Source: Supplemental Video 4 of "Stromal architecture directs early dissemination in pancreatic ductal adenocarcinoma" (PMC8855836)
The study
The authors image carcinoma cells and fibrillar collagen in fixed and live pancreatic tissue, and in engineered microtissues, to ask how the collagen around ducts relates to the behaviour of carcinoma cells.

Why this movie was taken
It is part of the live imaging of freshly cut tumour slices (300-350 µm thick, kept in warmed medium) from KPC mice (Kras G12D and p53 R172H mutations switched on by Pdx-1-Cre). No drug treatment is mentioned. Red is the fluorescent reporter carried by carcinoma cells, seen by multiphoton excitation; cyan is fibrillar collagen, seen without a label by second harmonic generation. The supplement calls the explant KPCT (tdTomato reporter); the matching figure legend says KPCG (ZsGreen1, shown in red), so the reporter is unsure. Single panel; the printed clock runs from 0 to 720 min, with frames 20 min apart. Scale bar 20 µm.

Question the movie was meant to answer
What do carcinoma cells in this live tissue do over 12 h, in shape and position, and how, if at all, does this relate to the collagen around them?

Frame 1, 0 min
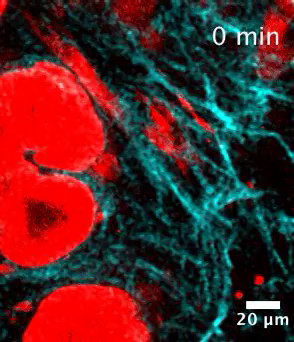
Carcinoma cells here still live in two settings: packed into gland-like epithelial nests, and scattered singly or in small groups through a collagen-rich stroma. In a normal duct, polarised cells join side by side around a lumen and rest on a basement membrane, which second harmonic generation does not detect. The fibrillar collagen outside it is made mostly by fibroblasts, unlabelled here. Kras and p53 mutations drive growth and can loosen this order, and in breast and pancreatic carcinoma aligned collagen is known to guide single cells (PMC5394287).

The nests are smooth-edged and cohesive, and one keeps a dark centre that is probably a lumen. The reporter is too bright inside them to resolve single cells. Fine collagen hugs their borders and enters the cleft between two lobes, where a rounded cell or bud touches the upper lobe at the cleft's mouth; whether it is leaving, joining or merely passing cannot be told yet. A reporter-positive band about 65 µm long, probably more than one cell, lies along the upper lobe's outer flank, parted from it by a thin gap. Farther out, a loose clump and single spindles lie parallel to neighbouring fibres, one spindle about 30 µm long directly along a thick bundle. The small isolated spheres are probably cell fragments.

This alignment suggests contact guidance, but one time point cannot show movement. The next 12 h test whether cells detach, change shape or travel along the collagen.

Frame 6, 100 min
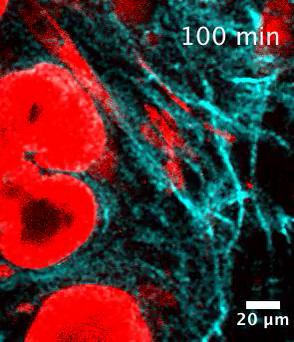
Carcinoma cells are now moving through the stroma, and their paths follow the collagen. The front of the spindle on the thick bundle has advanced about 13 µm away from the nests (roughly 8 µm/h) to where fibres cross, while its rear has drawn up further, so the visible body shortens from over 30 to just over 20 µm. From 60 min a second thin reporter-positive stretch comes into view behind it on nearly the same line, its front advancing fast in the last 20 min. Small reporter-positive dots bridge the two at 60-80 min, so they may be a follower and a leader, or two parts of one very long cell whose thin middle lies out of plane. Either way, this is direct support for contact guidance: adhesions probably grip the fibres while actomyosin pulls the body forward.

The nearby clump loosens into separate elongated cells, the lowest extending about 10 µm toward a dense bundle.

The nests stay cohesive, and the cell at the cleft's mouth dims without detaching. Their dark centres widened mostly by 20 min, and some distant fibres and fragments came or went, so a focal shift is likelier than lumen growth or collagen remodelling.

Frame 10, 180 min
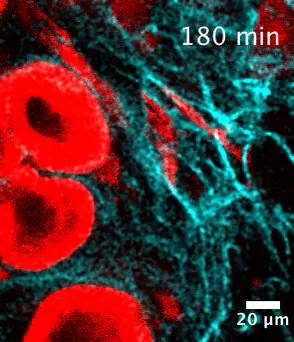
A very long cell now pulls itself along the collagen and picks a way through the fibre crossing. By 120 min the two aligned pieces have joined into one unbroken body about 75 µm long, with no visible boundary; this is either one cell or two end to end. Its rear comes forward by roughly 25 µm over the interval, about 11 µm of that in the last 20 min, and its centre moves at about 24 µm/h from 120 min.

The front falls back a few micrometres by 120 min, then by 140 min forks at the crossing: one prong stays beside the thick bundle and the other turns down the crossing fibre. From 160 min the second prong becomes a pointed front that leaves that fibre and enters a collagen-poor gap, while the first remains a stub. The cell probably tests competing tracks before committing. As the front nears a thin fibre across the gap, that fibre bends progressively toward the cell, by about 3 µm at 180 min, as expected if the cell pulls on it, though focal drift could contribute.

In the clump, the lowest cell rounds up against the dense bundle from 120 to 160 min, then narrows along it without net advance. No division is visible. The nests stay cohesive and the cleft cell stays attached; dark centres opening in separate nests still favour drift.

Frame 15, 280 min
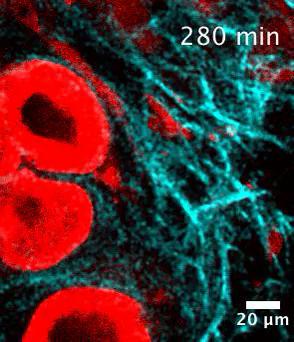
Stromal migration has sped up: one long spindle passes the fibre crossing, its front running about 65 µm farther from the nests and its centre about 80 µm between 180 and 260 min. The centre travels at roughly 60 µm/h, against about 24 µm/h during the approach; breast carcinoma cells on single fibres in culture reach about 70 µm/h (PMC8234170). The spindle stretches to almost 70 µm by 220 min, front past the next collagen junction and rear still at the crossing. The rear then comes free and catches up, and by 280 min the cell is short, rounded and nearly stopped, though part may lie out of plane. Only one body emerges, and at 200-220 min it covers at least as much area as the whole elongated body did before, so my "leader" and "follower" were probably one cell.

Two reporter-positive specks stay where the rear and the unused stub had been, and could be torn-off cell remnants. The bowed fibre is undetectable during the passage and straight by 240-260 min, consistent with released tension but not proof.

The lower clump cell fades without a traceable path, while its upper neighbour points a short process toward the crossing. The cleft cell extends slightly into the stroma but remains attached. The nests remain cohesive.

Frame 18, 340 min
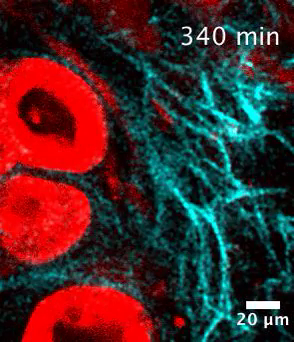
The cell at the cleft's mouth is loosening its contact with the upper lobe and spreading into the stroma. Its broad contact narrows to a pointed neck by 320 min, and by 340 min a dark gap separates its brightest part from the lobe. It is now a dim, thin spindle stretched along the lobe's flank, its body shifted only about 5 µm. This could be early detachment, or a neighbouring stromal cell peeling off the surface; a connection may persist out of plane. A second faint cell appears just beyond it, origin unseen.

The fast migrator vanishes by 300 min, so its fate is unknown. The remaining clump cell thins to a sliver parallel to nearby fibres without advancing, while the collagen network changes widely, one cross-bundle fading as a curved bundle brightens. Together these favour a depth shift over remodelling by cells.

The nests stay cohesive. A small reporter-positive body appears in the upper lumen by 340 min, possibly a shed cell or an inward fold of the wall.

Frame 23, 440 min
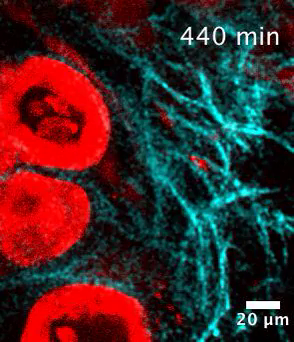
The main change is now inside the nests: cellular material fills the upper lumen, while stromal migration has largely stalled. The small luminal body becomes branched by 360 min and fades by 400 min. Dim material then spreads through the lumen, and by 440 min it resolves into several bright bodies, one about 20 µm across. These are probably shed or dying carcinoma cells, or infoldings of the wall. In the lowest nest, the wall bulges inward around a dark cavity at 360-380 min, and a separate bright body appears in that lumen at 440 min, just as the collagen pattern shifts, so a new depth coming into focus may explain much of this. The nest walls stay smooth and cohesive.

The cell at the cleft's mouth dims and broadens in place instead of leaving, which weakens my suggestion of early detachment. The sliver stays parallel to its fibres with little net travel. Another compact cell, about 12 µm long, appears between thin fibres after a faint trace at 420 min; it lies along them, but its route is unseen. The isolated sphere gives way to scattered specks, consistent with fragmenting debris.

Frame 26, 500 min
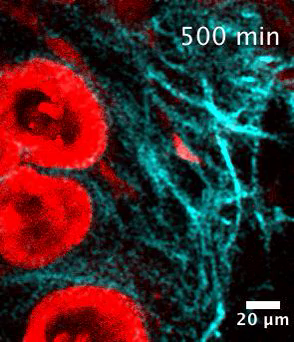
Stromal carcinoma cells are elongating again, and one appears to crawl along collagen back toward the nests. The compact cell between the thin fibres stretches from about 12 to 23 µm. Its front advances first, mostly by 480 min, while the rear holds until it shifts slightly by 500 min. Its body moves roughly 12 µm, fastest in the first 20 min. This again suggests protrusion before rear release, and shows that fibres set the axis of travel but not an outward direction. Its front comes almost up to the fading sliver, which lies on the same line. The two may be neighbours on one track, or parts of one long cell entering the plane, in which case some of this advance would only be apparent.

At the cleft's mouth, two dim patches become one continuous spindle about 30 µm long by 480-500 min, angled into the stroma with its rear still near the upper lobe. My "second faint cell" was therefore probably part of this cell, although two cells lined up remain possible. Detachment is again plausible but unproven.

In the upper lumen, the large dim body disperses, and by 500 min brighter bodies join the wall, favouring inward projections for these. Nests remain cohesive; the rearranged collagen still suggests a depth shift.

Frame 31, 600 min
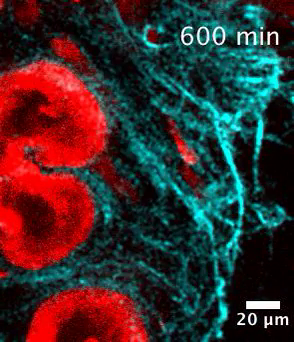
Stromal cells keep changing shape along the collagen but travel little, so the apparent crawl back toward the nests has stalled. By 520 min the compact cell is a thin spindle about 30 µm long, its nestward end now continuous with the place where the sliver lay; it has either protruded to that site or been one long cell with the sliver all along. At 540 min it is almost a thread about 22 µm long, then it thickens again by 580-600 min. Its outer end stays nearly fixed throughout, while its nestward end draws back or fades at 540 min and returns to about the same place. It probably holds its adhesions and reshapes without releasing its rear, though drifting out of focus and back could also cause the thinning.

A dimmer, elongated cell appears at 520 min in the collagen-poor gap beyond that outer end, nearly in line. The two almost touch around 540 and 580 min, but its arrival is unseen and contact unproven.

The cleft's-mouth cell stays dim beside the upper lobe, so detachment remains unproven. The band on the upper lobe's outer flank has dwindled to one short cell. The nests remain cohesive. By 580-600 min lumens and collagen change together, including a collagen loop around a small reporter-positive body, again favouring a depth shift over remodelling.

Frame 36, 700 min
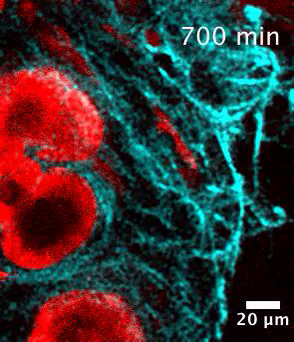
The long stromal cell is polarising toward the nests again, stretching along the collagen from about 32 to 44 µm. Its nestward end advances steadily by 7-9 µm, while the outer end shifts about 3 µm by 620 min and then holds. Protrusion without rear release, probably because the rear adhesions persist, makes this elongation rather than full crawling. The dim cell beyond it shortens toward a small rounded body against that end, though some of it may be leaving the plane.

Along the upper lobe's outer flank, another reporter-positive cell spreads into a longer, dimmer spindle parallel to nearby fibres. A thin aligned cell comes into view farther out at 700 min, its route unseen. The cleft's-mouth cell shortens and fades without visibly leaving.

The nests remain cohesive. The lower lumen widens, most abruptly by 700 min, while the upper and lowest lumens fill in and collagen changes widely. The nests' outlines barely expand, so a depth shift explains this better than fluid-driven swelling.

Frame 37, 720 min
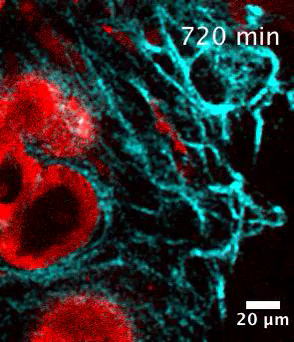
The long stromal cell probably releases its rear at last: its outer end moves in by about 10 µm while its nestward end gains 5-6 µm, shortening it from 44 to about 38 µm. A collagen fibre now runs directly into its leading tip. After the long hold, this order fits protrusion first, then actomyosin-driven rear retraction. However, its thickest part barely moves, so the outer tip may simply have left the plane.

A depth shift is clear elsewhere. The upper lobe's flank becomes ragged and overlaps collagen, as expected when the plane grazes its sheathed surface; cell dispersal or collagen invasion is less likely in 20 min. The lower lumens open further as the lowest nest's profile shrinks. The cleft's-mouth cell shortens to a faint remnant without a visible departure.

Over 12 h, nests stayed cohesive while stromal cells stretched, stalled and crawled along collagen in both directions. This supports contact guidance along an axis; escape from a nest was never shown.

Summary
Carcinoma cells in this slice behave in two ways: epithelial nests hold together around lumens, while scattered stromal cells stretch and move along the surrounding collagen. At 0 min, spindles already lie parallel to fibres. By 100 min the front of one has advanced along a thick bundle at about 8 µm/h. By 120 min it is part of an unbroken body about 75 µm long, whose front forks at a fibre crossing at 140 min and then commits to one branch. A single spindle then passes the crossing and runs outward at roughly 60 µm/h until 260 min, against about 24 µm/h during its approach; it rounds up and is lost by 300 min. Migration largely stalls by 440 min. From 440 to 500 min another cell elongates and appears to crawl back toward the nests; it stalls by 600 min, lengthens to just over 40 µm by 700 min, then shortens at 720 min. Fronts often advance before rears, consistent with protrusion, adhesion and actomyosin-driven retraction, although none of that machinery is labelled. Nest walls stay cohesive. Changing lumens and the wholesale change in collagen pattern, most abrupt at 700-720 min, mostly reflect a shift in depth.

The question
The movie answers partly. Stromal carcinoma cells elongate, shorten, pause and travel, and their long axes and paths usually match nearby fibres. Frames at 0-180 min show this best, the outward run spans 180-260 min, and the apparent return crawl spans 440-500 min. Collagen therefore appears to set an axis of movement, but probably not its direction, since cells seem to go both ways. The contrast with the static nests fits work on aligned substrates, where single mesenchymal-like cells follow the alignment and cell-cell contacts restrain that response (PMC5394287). Cause is not shown: collagen was not perturbed, few cells could be followed, and depth drift interrupts their tracks. Nests remain cohesive within their collagen sheaths, and the cell at the cleft's mouth never clearly leaves, so the movie does not show how stromal cells arise from nests.

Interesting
1. The outward cell forks at the fibre crossing, keeps one prong, and then moves about two and a half times faster, leaving reporter-positive specks at the crossing. It may have been held there by competing adhesions or a tight pore until its rear tore free. The speed is within that of breast carcinoma cells on single fibres (about 70 µm/h; PMC8234170), so a special low-adhesion mode is not required; a macrophage carrying engulfed reporter is also possible. Confidence is moderate for one cell, because area is conserved through the crossing, and low for the mechanism. Test with faster volumetric imaging, macrophage labelling, and integrin or ROCK inhibition.

2. A thin fibre ahead of that cell bends progressively toward it from 140 to 180 min, by about 3 µm, and is straight again after it passes. The cell may pull on collagen, which then recoils. Confidence is low to moderate, given drift and the fibre's disappearance at 200-220 min. Test by tracking fibres in 3D and inhibiting myosin or ablating the cell.

3. Reporter-positive bodies appear in the upper lumen by 440 min, and some join the wall by 500 min. They could be inward tufts or shed, dying cells. Confidence is moderate that they are cellular, low on their nature. Test with 3D stacks, a membrane marker and a live caspase reporter.

